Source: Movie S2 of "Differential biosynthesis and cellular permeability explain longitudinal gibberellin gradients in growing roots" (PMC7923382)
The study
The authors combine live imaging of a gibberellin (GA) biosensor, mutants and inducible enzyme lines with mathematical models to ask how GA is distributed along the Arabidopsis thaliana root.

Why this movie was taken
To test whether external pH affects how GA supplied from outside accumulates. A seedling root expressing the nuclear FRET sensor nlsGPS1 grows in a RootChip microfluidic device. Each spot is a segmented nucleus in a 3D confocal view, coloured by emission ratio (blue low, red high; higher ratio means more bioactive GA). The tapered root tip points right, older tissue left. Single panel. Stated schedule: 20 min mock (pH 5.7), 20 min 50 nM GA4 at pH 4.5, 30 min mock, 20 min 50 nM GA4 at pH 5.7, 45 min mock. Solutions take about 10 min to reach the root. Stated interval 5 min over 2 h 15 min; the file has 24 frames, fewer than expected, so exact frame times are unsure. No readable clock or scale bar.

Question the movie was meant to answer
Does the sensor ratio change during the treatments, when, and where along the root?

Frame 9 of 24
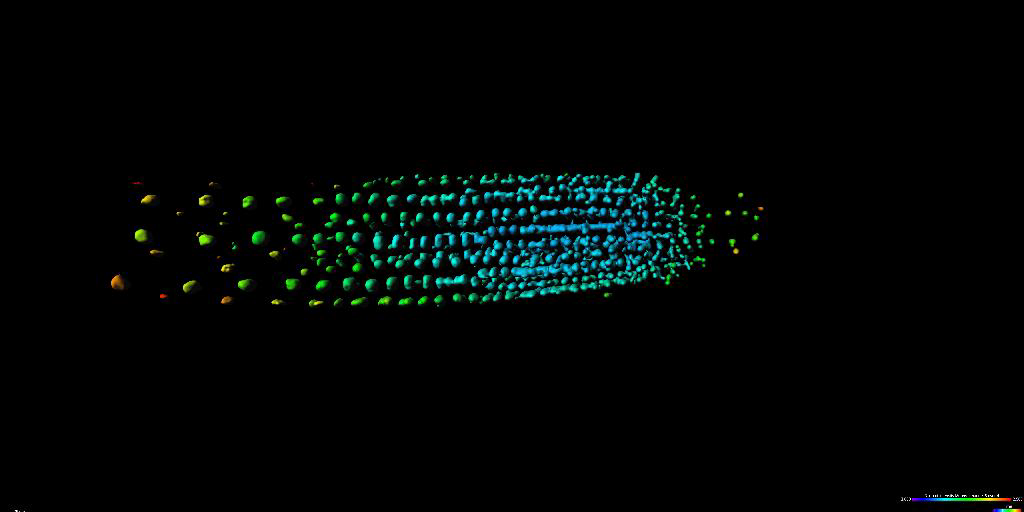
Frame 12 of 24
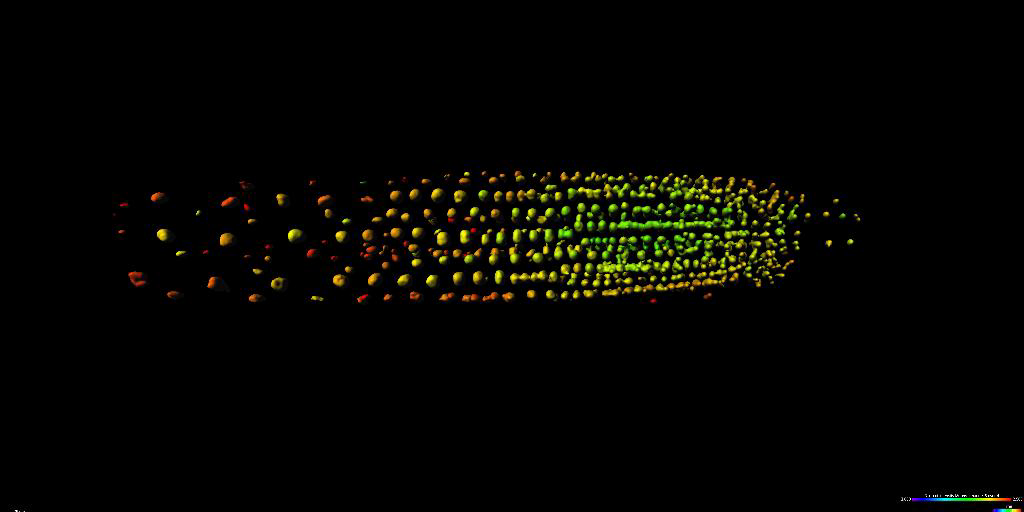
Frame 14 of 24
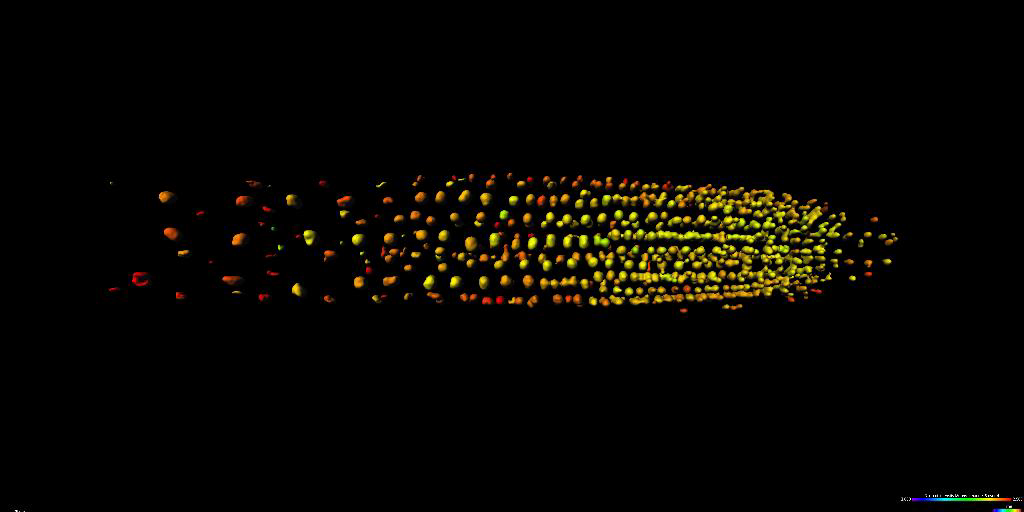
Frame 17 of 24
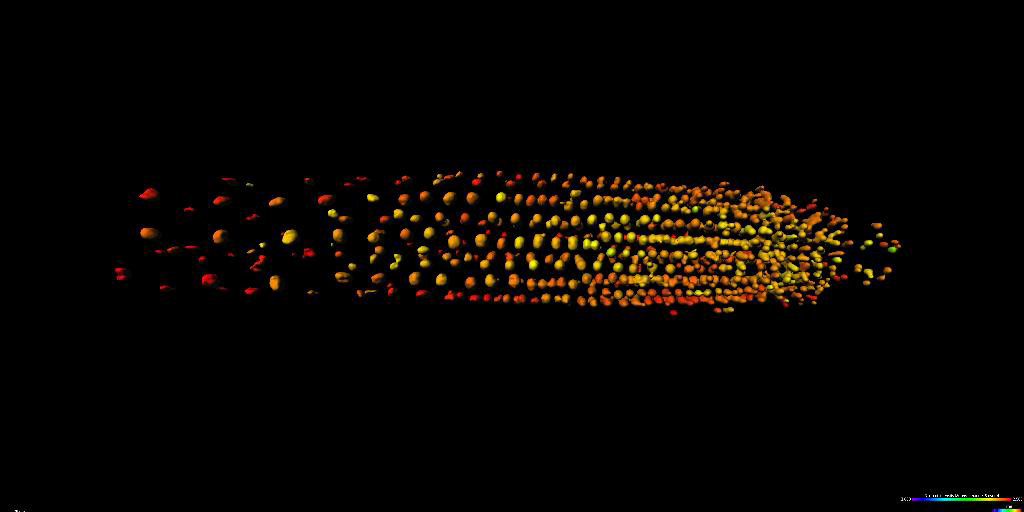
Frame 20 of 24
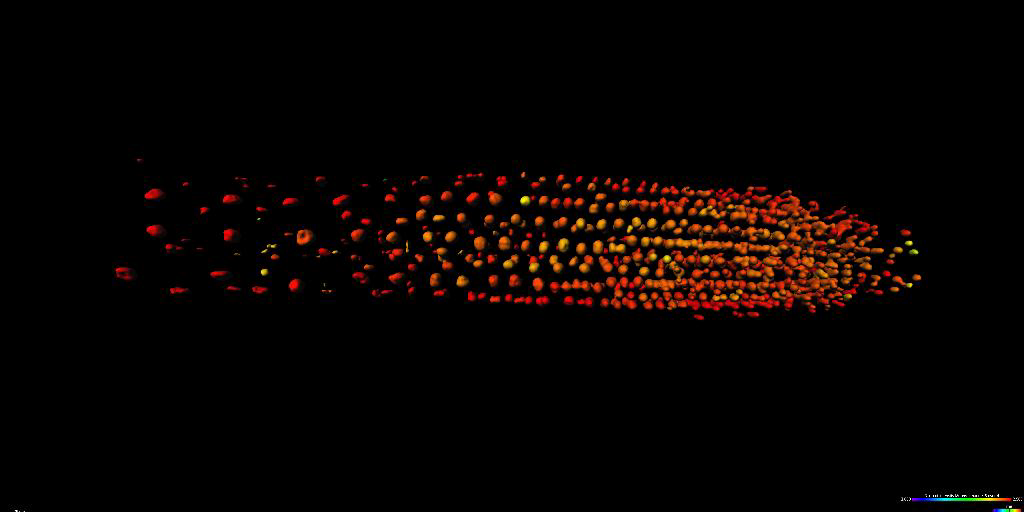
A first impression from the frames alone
The lengthwise GA profile inverts locally: the lowest region moves from the meristem to the start of elongation. Seen: through frames 9-11 the central meristem is lowest. From about frame 14 inner nuclei shootward of it lag, and by frame 24 they are the clearest low region while the meristem is at the top of the scale. The native gradient has the opposite order. Inference: a zone with strong GA catabolism, poor supply or growth dilution appears only under GA4 load. This is notable because the elongation zone is normally where GA is high. Optical depth and the clipped scale could contribute.

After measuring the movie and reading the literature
After gibberellin loading, root low point moves shootward
In two of two roots loaded with the hormone gibberellin, and not in one untreated root, the cells reading lowest on a hormone sensor ended up just behind the dividing tip, where elongation starts, although the cause is untested and in one of the roots only the central rows show it.

The tests that would settle the cause (a non-binding sensor, depth-matched raw ratios, mutants under the same pulse) cannot be run on these movies. What follows is a confirmed pattern with an open cause.

In an untreated root the nlsGPS1 sensor reads lowest in the dividing tip. The first reader saw the low point move to the start of elongation after GA4. In Movie S2 this holds for central rows only. The chance that a central meristem nucleus outranks a transition nucleus is at most 0.12 in 12 of 12 frames before frame 13, and 0.57-0.88 in all 6 unique frames from 18 on. The flip is at frames 17-20, later than stated. Over all rows it is clear only at frame 24; size-matched flank nuclei show nothing, though they are clipped. Tracked nuclei in this movie show no rank change. 'Inner' tissue is not supported: these are central in projection and probably nearest the viewer.

Movie S1, with doses reversed, is the stronger case and is mostly unclipped in the zones compared. By frame 28 the meristem reads about 2.43, the transition zone 2.29 and older cells up to 2.68; 10 of 10 frames from 21 rank the transition zone below the meristem. Size-matched differences are negative in 6 of 6 classes, with 4 excluding zero. About 54 of 74 tracked nuclei at 180-420 px fall over frames 22-30, against 10 of 23 near the tip and 16 of 45 in older cells. The meristem's rise is in the mean only. A slight dip was already present under pH 5.7 GA4 and briefly reversed, so low pH is not shown to be needed. The one mock root keeps the native order in 20 of 20 frames.

Weak local import, at a published alkaline domain, or GA2OX removal would fit, but both are inference. Rivals remain: an optical offset, supported by central nuclei reading lower in every set; slow GPS1 unbinding or sensor turnover; and dilution, which at the paper's published rate could give the fall, although measured strain (2.6%) predicts a third of it and faster-straining cells do not fall.

The source plots only 0 and 20 minutes after each dose, heavily smoothed, with any low in the meristem (Fig. 4; also Fig. 3 and Fig. S8), and does not describe the reversal. The nearest opened paper is the source itself. What is left as new is a late low point behind the meristem in two of two treated roots, one of them partial.

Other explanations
1. Optical or sensor-ceiling offset, about 25%. For: central nuclei read lower than flank nuclei in 9 of 9 frame sets (lateral coefficient positive); main shows the dip only in central rows; a fixed ~5% lower reading would appear once true levels flatten. Against: S1 flanks show it (3 of 3 size classes) and tracked S1 transition nuclei keep falling. S1 reoriented at frames 17-21, where tracking was poor; a focus change there is possible. Depth-matched raw data are unavailable.

2. Sensor turnover or slow unbinding, about 18%. New unbound sensor in enlarging cells would lower the ratio. For: slow reversibility. Against: older S1 cells do not fall (0.000, n=53). Not testable here.

3. Growth dilution, about 10%. For: the paper's published elongation-zone rate, 0.12 per h, over 40 min would dilute by about 8%, or about -0.04 at the sensor slope of ~0.5, which equals the fall seen. Against: strain measured in S1 was 2.6% [1.9,3.3] in the transition zone (n=66), 4.3% in the meristem (n=25), 4.7% in older cells (n=64), predicting about -0.013, and older cells straining more do not fall. The meristem strain exceeds the published rate (0.027 per h, about 1.8% in 40 min), so these strain values may be biased. Dilution is disfavoured, not excluded.

4. Clipping as whole cause, about 2%: cannot explain S1, mostly unclipped.

5. Photobleaching or low pH on the sensor: mock order kept in 20 of 20 frames, one root only.

Catabolism versus import within the best reading: the ga2ox quintuple mutant kept a normal exogenous gradient at 20 min, pH not varied; ga2ox heptuple has its larger effect in the elongation zone.

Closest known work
Nearest: PMC7923382 (source, opened): same sensor and roots, faster meristem loading at low pH, gradient otherwise rising shootward. Left as new: after both doses, the low point lies behind the meristem in 2 of 2 treated movies.

PMC12684920 (opened in passages): GA4 gradient from synthesis, plasmodesmatal diffusion, catabolism; ga2ox heptuple effect larger in the elongation zone. Differs: endogenous GA, no GA4 pulse in the passages read.

PMC12318176 (opened in passages): GA2OX6/8 expressed from the elongation zone, a possible sink. Differs: no GA4 loading in the passages read; elongation zone still reads higher.

PMC10414970 (opened in passages): alkaline surface domain at the transition/early elongation zone, a possible import barrier. Differs: no GA.

PMC11449061 (opened in passages): GPS1 slow reversibility; GPS2 reveals depletion. Differs: hypocotyl.

PMC3410372 (review, opened in passages): summarises Band et al. 2012, dilution giving a GA gradient in the elongation zone. Differs: a model, endogenous GA. It is the nearest idea for a fall on entering elongation. Band 2012, Rizza 2017 and Shani 2013 were not read.

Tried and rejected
Clipping as sole cause: rejected by S1. Nuclear size as sole cause: dip survives in 4 of 6 S1 classes and 2 of 5 main classes, so weakened rather than removed in main. Low pH or imaging alone: S3 never inverts, 20 of 20 frames, one root. 'Inner nuclei': not shown. Inversion over the whole width in main: not established. Growth dilution: disfavoured by measured strain, not excluded. My earlier statement that tracked main-movie cells changed rank is withdrawn: 2.74 against 2.75 at frame 21, with 6 meristem nuclei, shows no rank change. My earlier statement that low pH opens the effect is withdrawn: S1 was already slightly inverted under pH 5.7 GA4.

